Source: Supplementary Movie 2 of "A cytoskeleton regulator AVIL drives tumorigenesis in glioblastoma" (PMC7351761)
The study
The authors ask what advillin (AVIL), an actin-regulatory protein of the villin/gelsolin family, does in glioblastoma. They lower or raise its level in glioblastoma cell lines, glioblastoma stem/initiating cells and control cells, and examine growth, movement and tumour formation.

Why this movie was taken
It follows individual GSC11 glioblastoma stem cells in a 3D culture. Cells were transfected with control siRNA (siGL2, labelled siCT, left panel) or siRNA against AVIL (siAVIL, right panel), and two hours later moved into medium containing 50% Matrigel. The grey image appears to be transmitted light. A DNA dye (SiR-DNA) was added so that cells could be tracked semi-automatically with TrackMate in ImageJ; coloured lines are the tracks, and the meaning of their colours is not stated. Imaging began 6 h after transfection, one image every 20 min for 24 h. The printed clock (apparently h:min) runs from 00:00 to 24:00. Scale bar apparently 100 µm (small print).

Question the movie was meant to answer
How do individual GSC11 cells in Matrigel behave and move over 24 h with control or AVIL siRNA?

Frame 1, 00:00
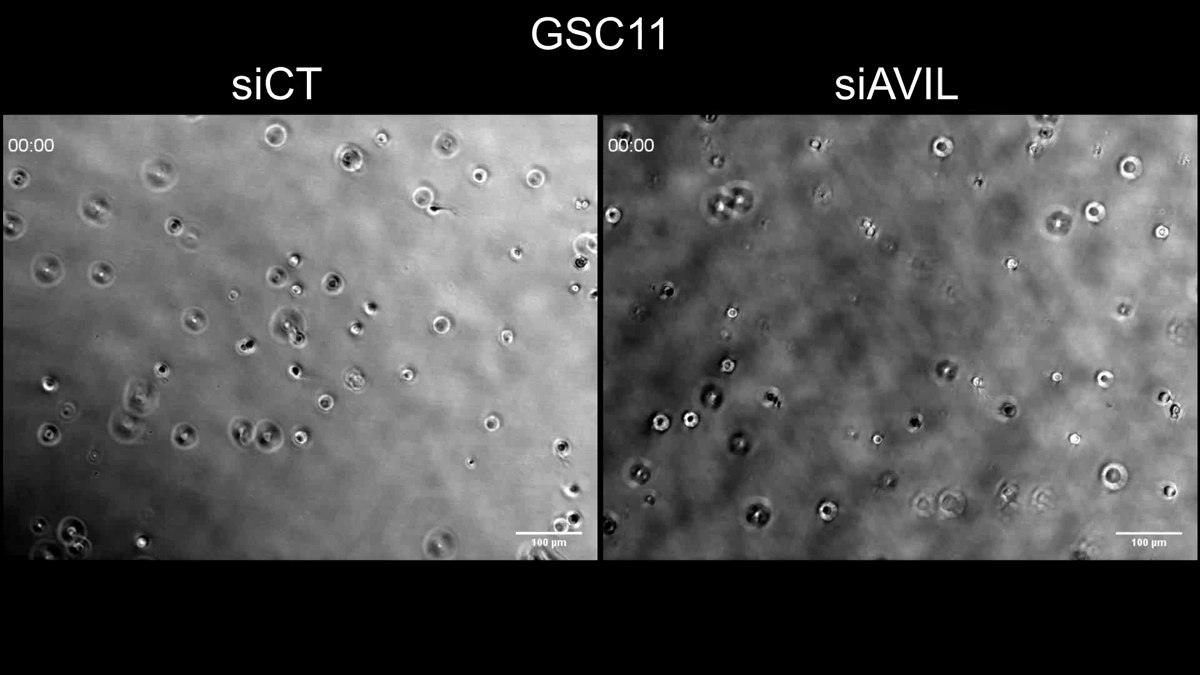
GSC11 glioblastoma stem cells are suspended singly in Matrigel, a basement-membrane gel rich in laminin and collagen IV. To move through such a matrix, glioma cells generally push out actin-filled protrusions, grip the gel through integrins, and pull the cell body and stiff nucleus forward with actomyosin, sometimes digesting the matrix as they go. Advillin belongs to the villin/gelsolin family, whose members bind, cap, bundle or sever actin filaments (PMC10531751), so losing it could plausibly weaken protrusion or traction. It could also affect survival or division, which this movie may help separate from movement.

At this point, 6 h after transfection and about 4 h after embedding, the cells have barely begun to engage the gel. In both panels nearly all are rounded and separate, with a few touching pairs that could be neighbours or recent divisions. They sit at different depths, so the broad halos are out-of-focus cells rather than larger ones. A few control cells already carry thin processes, the clearest a tapered one, and at least one siAVIL cell holds a small fan of fine processes toward a larger neighbour. Early protrusion is therefore present in both conditions. The siRNA has probably begun to cut AVIL mRNA, while existing advillin protein may persist. No tracks are drawn yet, so motility is still unknown.

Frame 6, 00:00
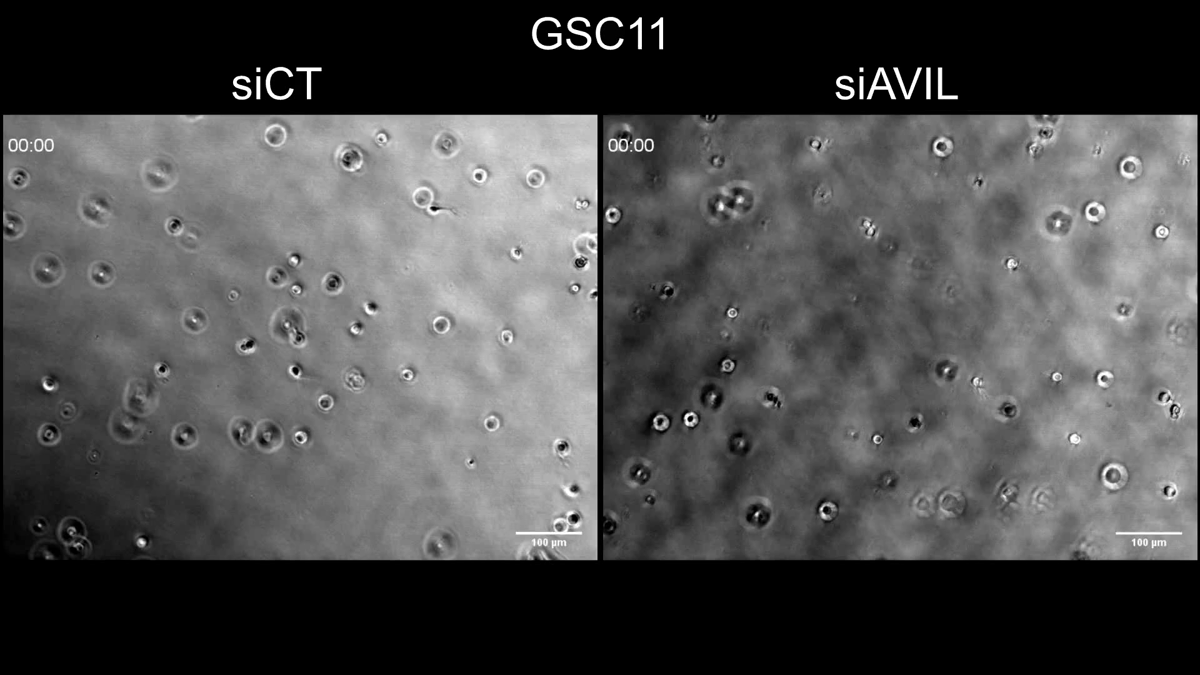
No biological time has passed for the GSC11 cells: the clock still reads 00:00 in both panels, and every cell keeps the same outline and position, so this is the opening image held on screen. The stillness therefore says nothing about whether the cells can move, and it cannot be read as paused migration in either condition. The control cell's tapered process likewise has not been shown to be stable, since it has not been followed through any real interval.

The first informative comparison will come once the clock advances. Then the question is whether rounded cells send out processes and carry their nuclei along behind them, or only extend and retract in place. With siAVIL, any early movement could still rely on advillin made before the knockdown, so a difference, if there is one, may take hours to emerge.

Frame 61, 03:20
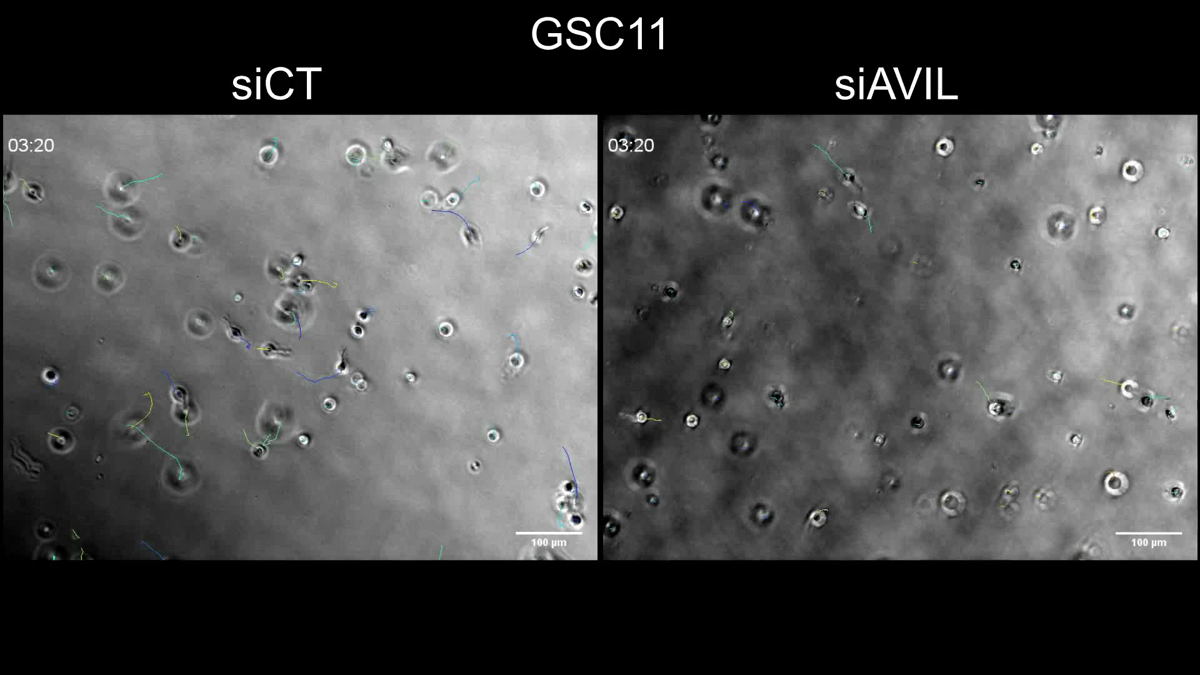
Many control GSC11 cells have now switched from sitting in the gel to crawling through it. Several have elongated, and their tracks run tens of micrometres, the longest about 120 µm. The cell with the tapered process moved in the direction that process pointed, so the process was probably a leading protrusion that pulled the body forward. A two-lobed body put out processes at opposite ends by about 02:00 and had parted by 03:00 into two spindles crawling in opposite directions. They could be sisters or touching neighbours, but each followed its own front. Paths diverge while other cells stay put, which argues against gel drift.

With siAVIL, a minority of cells also travel, but most remain round and nearly in place. One moved about 40 µm along its thin processes until it met a larger cell, and a touching pair shifted about 30 µm together. An irregular body has not gone far, which could be failed protrusion, two overlapping cells or early damage.

The siAVIL cells can therefore still move, perhaps using residual advillin or other actin regulators. At about 9 h after transfection, fewer moving cells would fit early advillin loss, but differences in gel or starting health remain possible.

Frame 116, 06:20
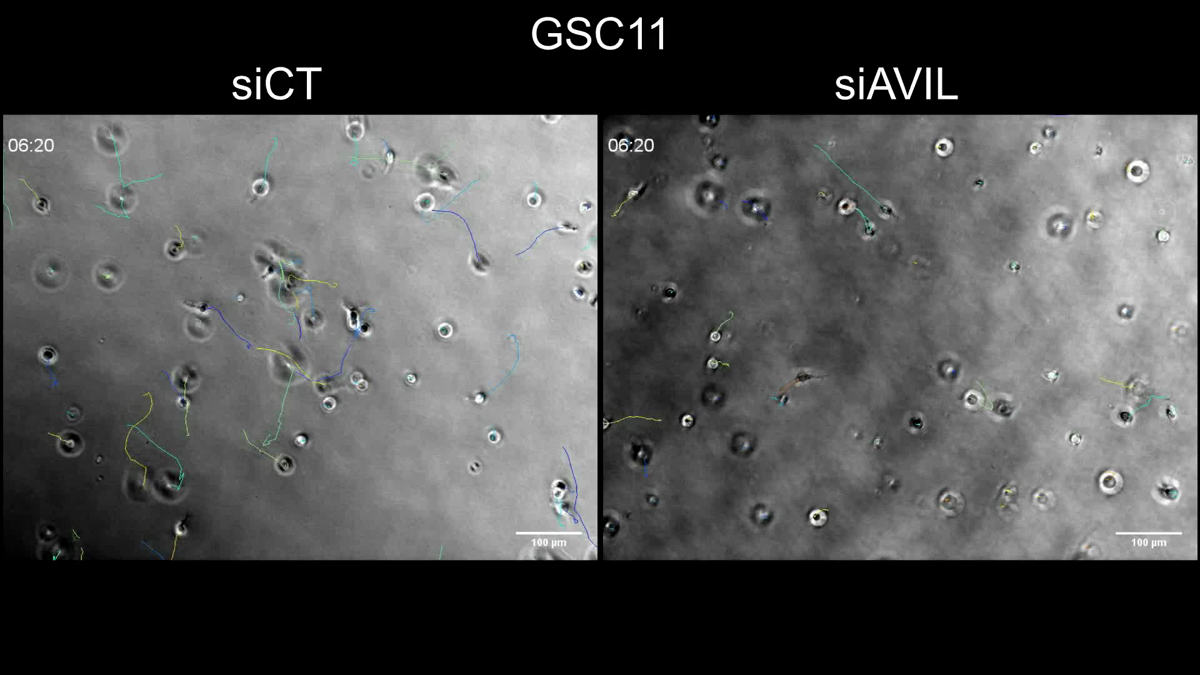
Control GSC11 cells keep invading as individuals. Several tracks have lengthened, sometimes with sharp turns, while other cells stay round, so the population is mixed. One mover reached two neighbours, and by 06:00 one of the three had stretched out again behind two thin processes, so meeting other cells did not silence protrusion.

The siAVIL cells are also becoming more active, so the knockdown has not abolished motility at about 12 h after transfection. Near the top, one has travelled roughly 150 µm since the start, about 24 µm/h, close to control movers, and another has crawled about 80 µm to the edge of the field. Between about 04:00 and 05:00 two irregular or paired bodies come apart. From one, a spindle crawls off behind a long process and leaves a small partner in place; from the other, a crawler parts from a cell that becomes round. Overlapping neighbours or daughters separating would both look like this, and such activity makes early death less likely. The cell that had met a larger neighbour has also backed off it.

The remaining difference is mainly how many cells move. Advillin loss may make it harder to start or sustain polarized protrusion, but residual protein or uneven siRNA uptake could explain the fast siAVIL cells.

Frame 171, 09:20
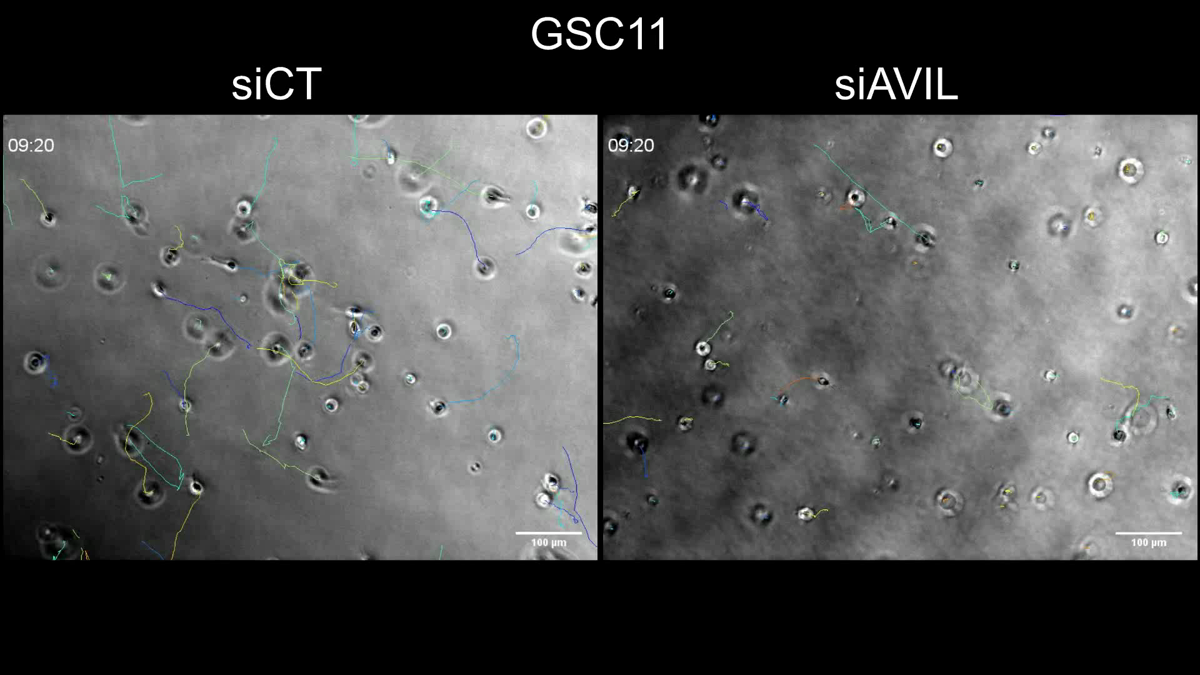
Control GSC11 cells repeat a protrude-then-pull cycle. A cell in the right half of the field holds a thin process ahead of it at about 07:20, and its body covers roughly 65 µm between 06:20 and 09:20. Another left a larger neighbour as a spindle and travelled about 85 µm, and a third, in the centre, advances behind a long slender process. In the trio right of centre, by contrast, one cell stretches long thin processes from both ends from about 07:20 and stays put. Opposed pulls may cancel, as proposed for other glioblastoma cells (PMC13606977). Process leading body suggests polarized actin growth, grip on the gel and rear contraction, though none is labelled. Many control cells remain round and still.

With siAVIL, the fast cell keeps its straight course at just over 20 µm/h, so its polarity and traction persist about 15 h after transfection. Its follower turned sharply, while the spindle-shaped cell lost its forward process and managed only about 30 µm. Such weakly sustained protrusion would fit advillin loss, but control cells pause too. Most siAVIL cells stay round, without obvious widespread fragmentation, so death does not readily explain their immobility yet.

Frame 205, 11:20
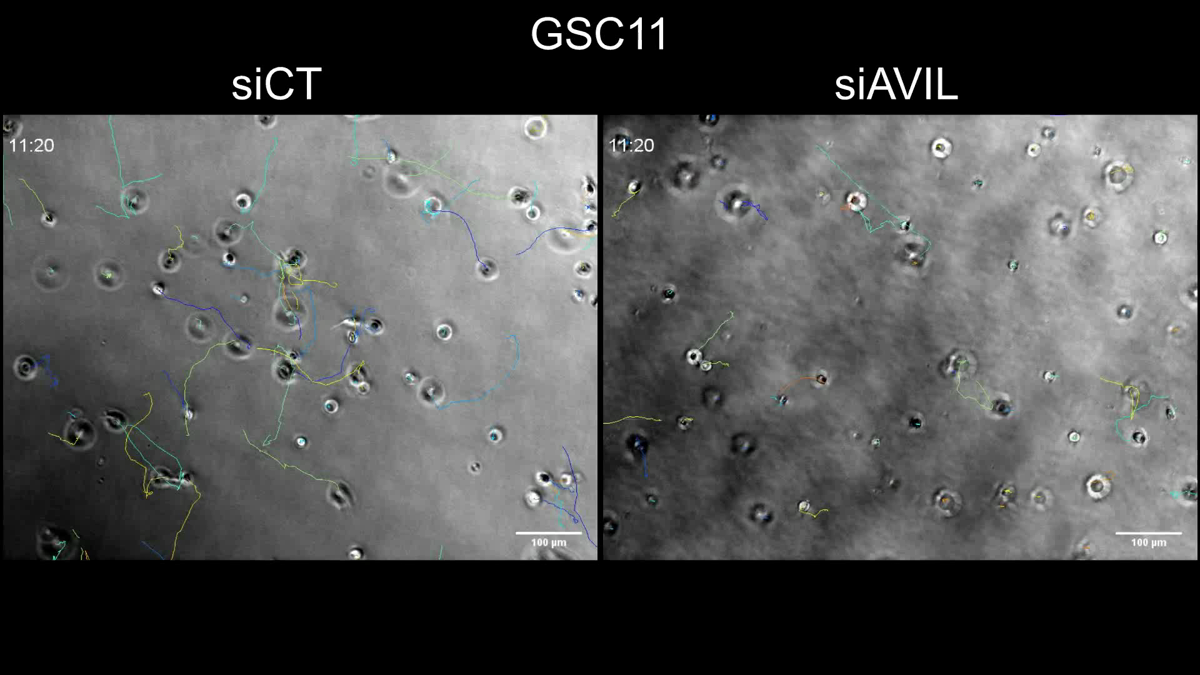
Control GSC11 cells keep cycling between crawling and resting. At the lower left, one stretches into a spindle and moves about 50 µm, and another closes the gap to a neighbour until the two touch. A third, right of them, continues its earlier course while elongated. The central cell with the slender process instead retracts it and rounds up almost in place, and the cell with opposed processes keeps them without travelling. A protrusion therefore does not guarantee movement: it probably has to grip the gel, win over rival fronts and transmit actomyosin pull before the body follows.

With siAVIL, the fast cell turns sharply at about 10:00 toward a blurred cell that has sat there since the start, and by 11:20, about 17 h after transfection, it lies over it. It covers roughly 40 µm on the way, so it slows little before arriving. Meeting a neighbour could therefore have ended its straight run, if both are at similar depth, so the turn is not clean evidence of declining advillin. Near the right edge, two siAVIL cells still shift tens of micrometres, while most others stay round and hardly move. The contrast remains one of fewer sustained movers, without obvious widespread cell breakup.

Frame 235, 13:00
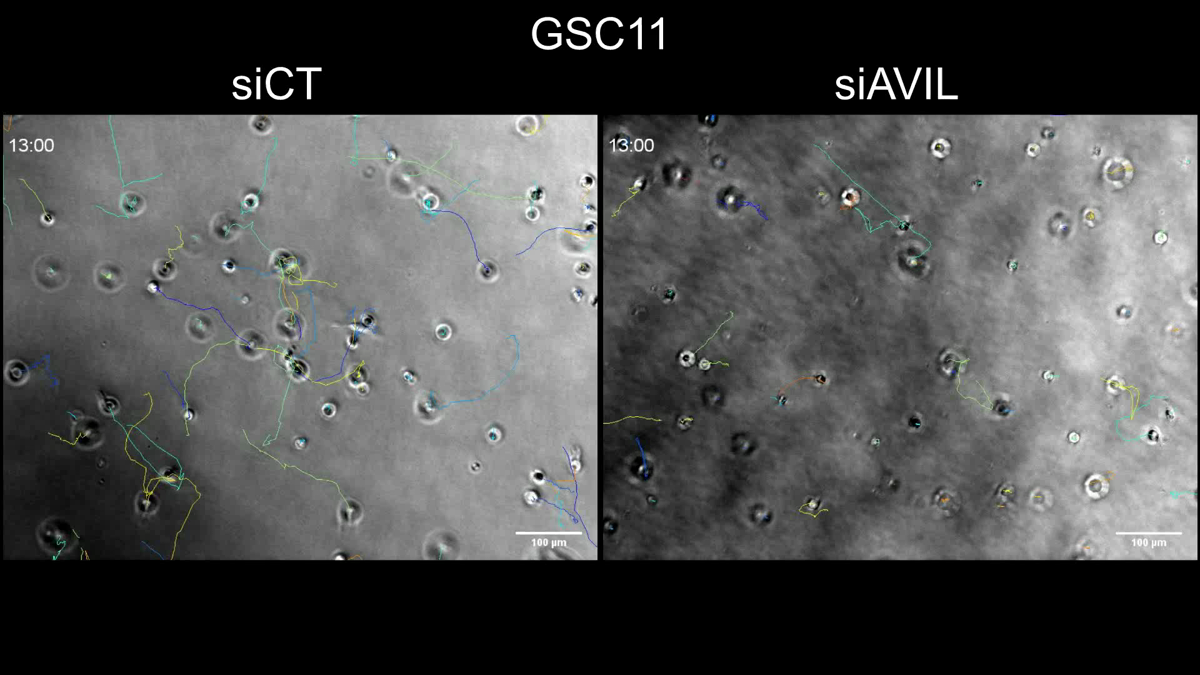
GSC11 control cells keep remodelling their contacts as they crawl. At the lower left, the two cells that had come together part again, one moving about 40 µm and rounding up, so that contact was not a lasting junction. The spindle-shaped cell to their right advances about 30 µm and then becomes rounder, consistent with rear retraction after a pull. Right of centre, the cell with opposed processes still makes no headway, but its longest process is thinning, perhaps the start of breaking the stalemate. Most other control cells shift little.

With siAVIL, the largest move is at the lower left, where a cell that had crept forward for hours doubles back about 40 µm along its own track, about 19 h after transfection. Near the right edge, another doubles back about 30 µm and a neighbour moves about 20 µm, while one near the bottom loops within a small area. The formerly fast cell shifts only about 10 µm and stays over its blurred neighbour; its broad halo means movement in depth could hide some travel. These siAVIL cells can still generate force but often reverse their polarity and make little net progress. Turning control cells make advillin loss only a possible cause.

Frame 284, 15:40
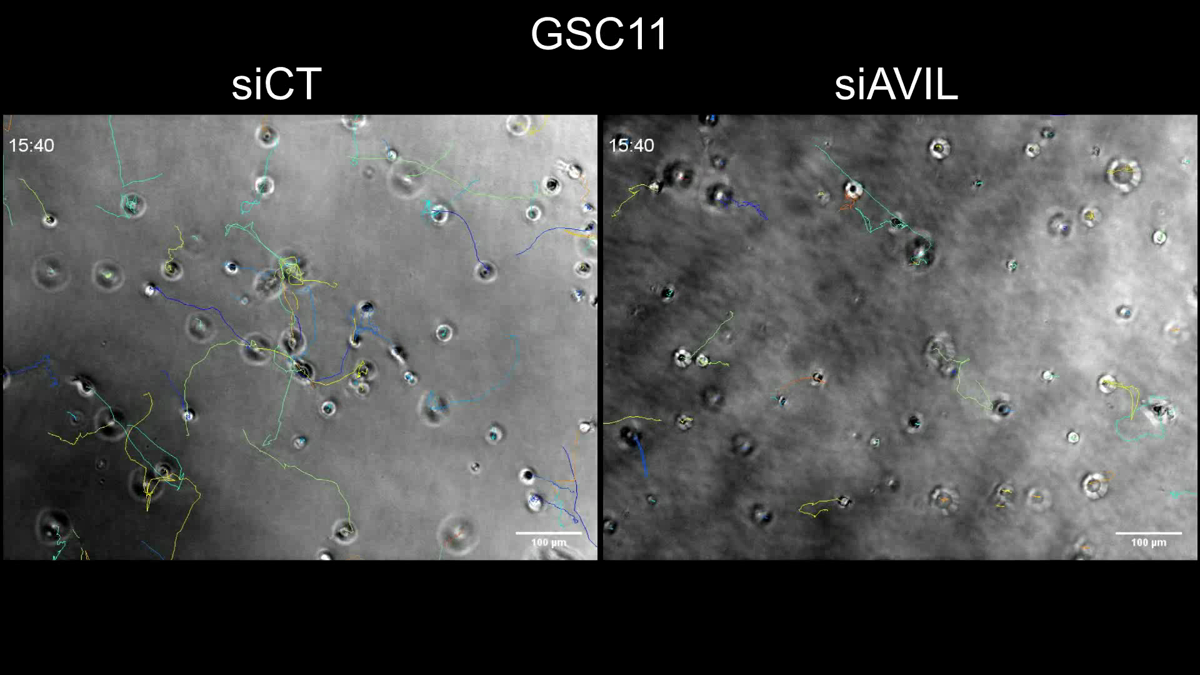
Control GSC11 cells switch back from relative rest to active crawling. Above the central group, one stretches into a spindle and returns about 90 µm along its own earlier track, mostly between 13:40 and 15:20, to join its neighbours; as it arrives, another cell moves out on the far side. Below the group, a second spindle pokes out by 14:20 and has drawn back by 15:00. Right of centre, the cell that had held opposed processes loses one, leans toward the other side and crawls away as a spindle, so breaking the symmetry released it. Near the right edge, another pulls its body about 60 µm along the process it held out at 13:00. At the lower left, the two cells that parted are close together again.

With siAVIL, about 22 h after transfection, the cell that was looping near the bottom breaks into a directed path of about 45 µm, and the one at the lower left reverses again, retracing about 55 µm, perhaps through gel it had loosened. Two cells near the right edge come together. The formerly fast cell still makes little headway, and most others stay round. Some siAVIL cells can therefore regain polarity and traction, so reduced advillin, if achieved in them, does not lock cells into rest.

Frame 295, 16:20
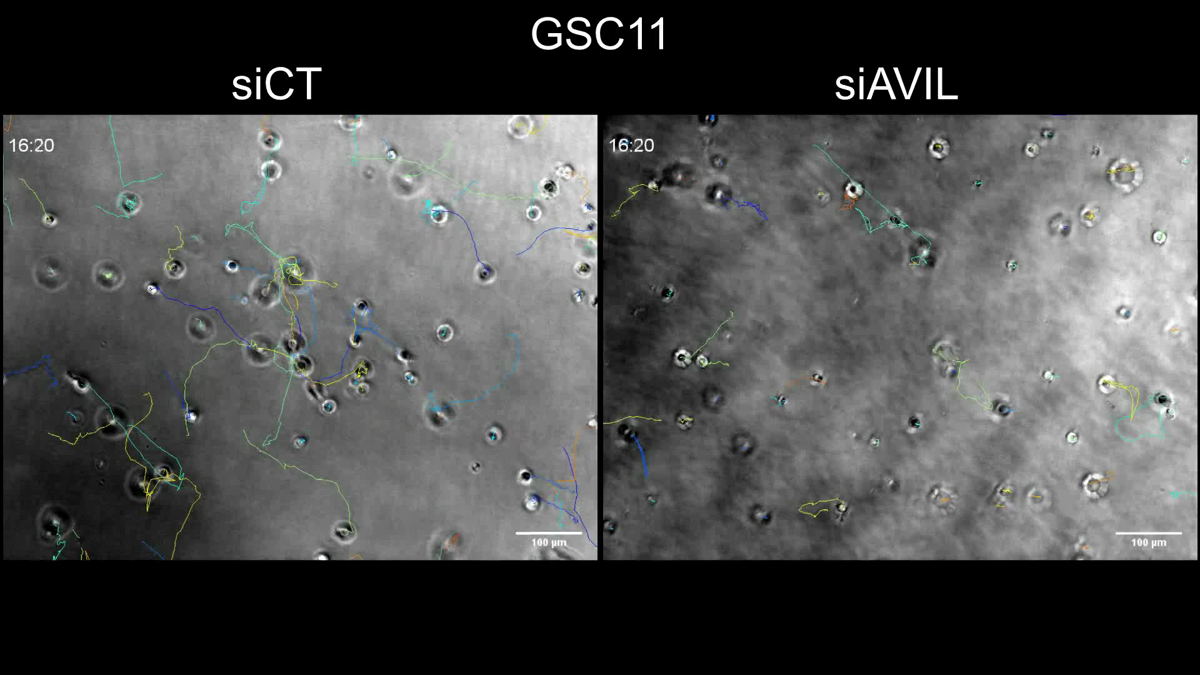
Control GSC11 cells are handing movement from one cell to another: some finish a pull and shorten while another sets off. Below the central group, a spindle-shaped cell slides out again by 16:20, along the line where one poked out and drew back at about 14:40, and stretches toward a round cell lying beyond. It is therefore probably a member of the group squeezing out on a second attempt, and a fresh division is not needed to explain it. The elongated cell right of centre instead shortens nearly in place, and the stretched cell near the upper right edge also becomes more compact, as expected if the front loses its grip or the rear contracts.

With siAVIL, the crawler near the bottom holds its place until 16:00, then turns aside by only about 10 µm, so its directed run has at least paused. The irregular pair at the right edge tightens into a more compact shape without travelling far, and the formerly fast cell stays put. Forty minutes is too short to separate advillin loss from the normal resting phase that control cells also show.

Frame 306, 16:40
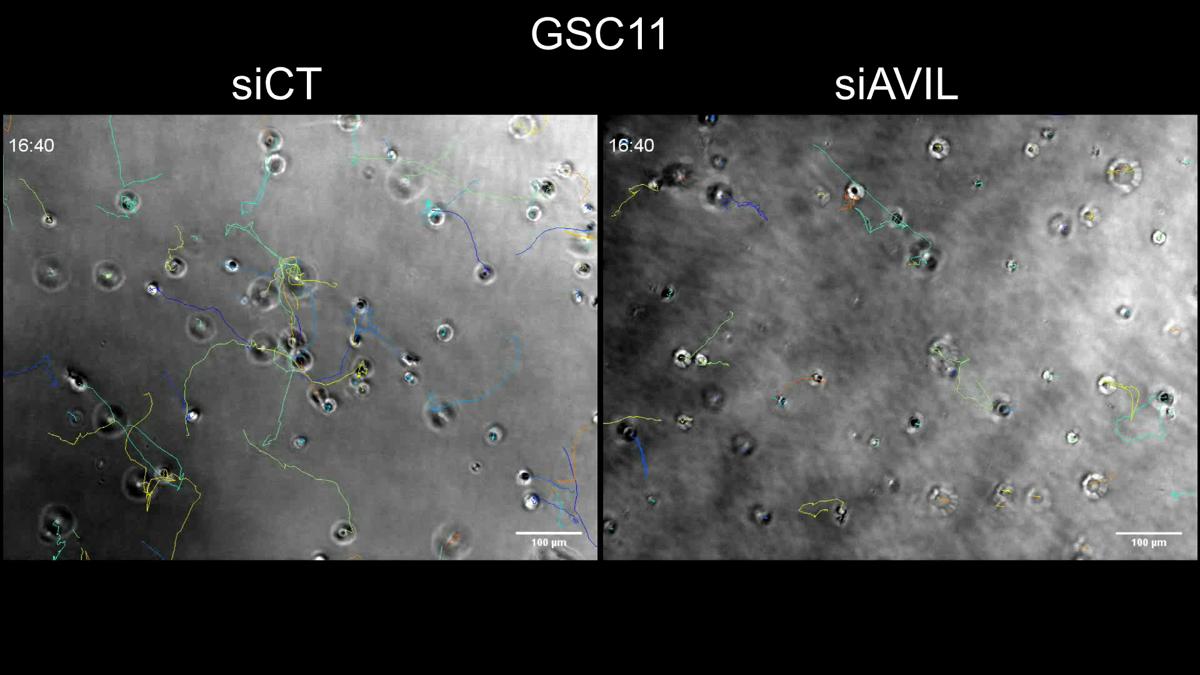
Control GSC11 cells make only short adjustments over this single 20 min step. The spindle-shaped cell beside the central group shifts about 10 µm further from it, becoming shorter and broader as it meets a round neighbour. That fits the body catching up with its front, and its direction supports movement away from the group. The elongated cell right of centre, which had shortened, stretches again and advances roughly 10 µm, so its compact phase was probably a pause between pulls rather than loss of polarity.

With siAVIL, most cells stay in place about 22.7 h after transfection. The crawler near the bottom shifts only about 10 µm, and a blurred cell left of the right-hand group changes outline, which could be reshaping or movement in depth. So little movement in either group adds no evidence about advillin.

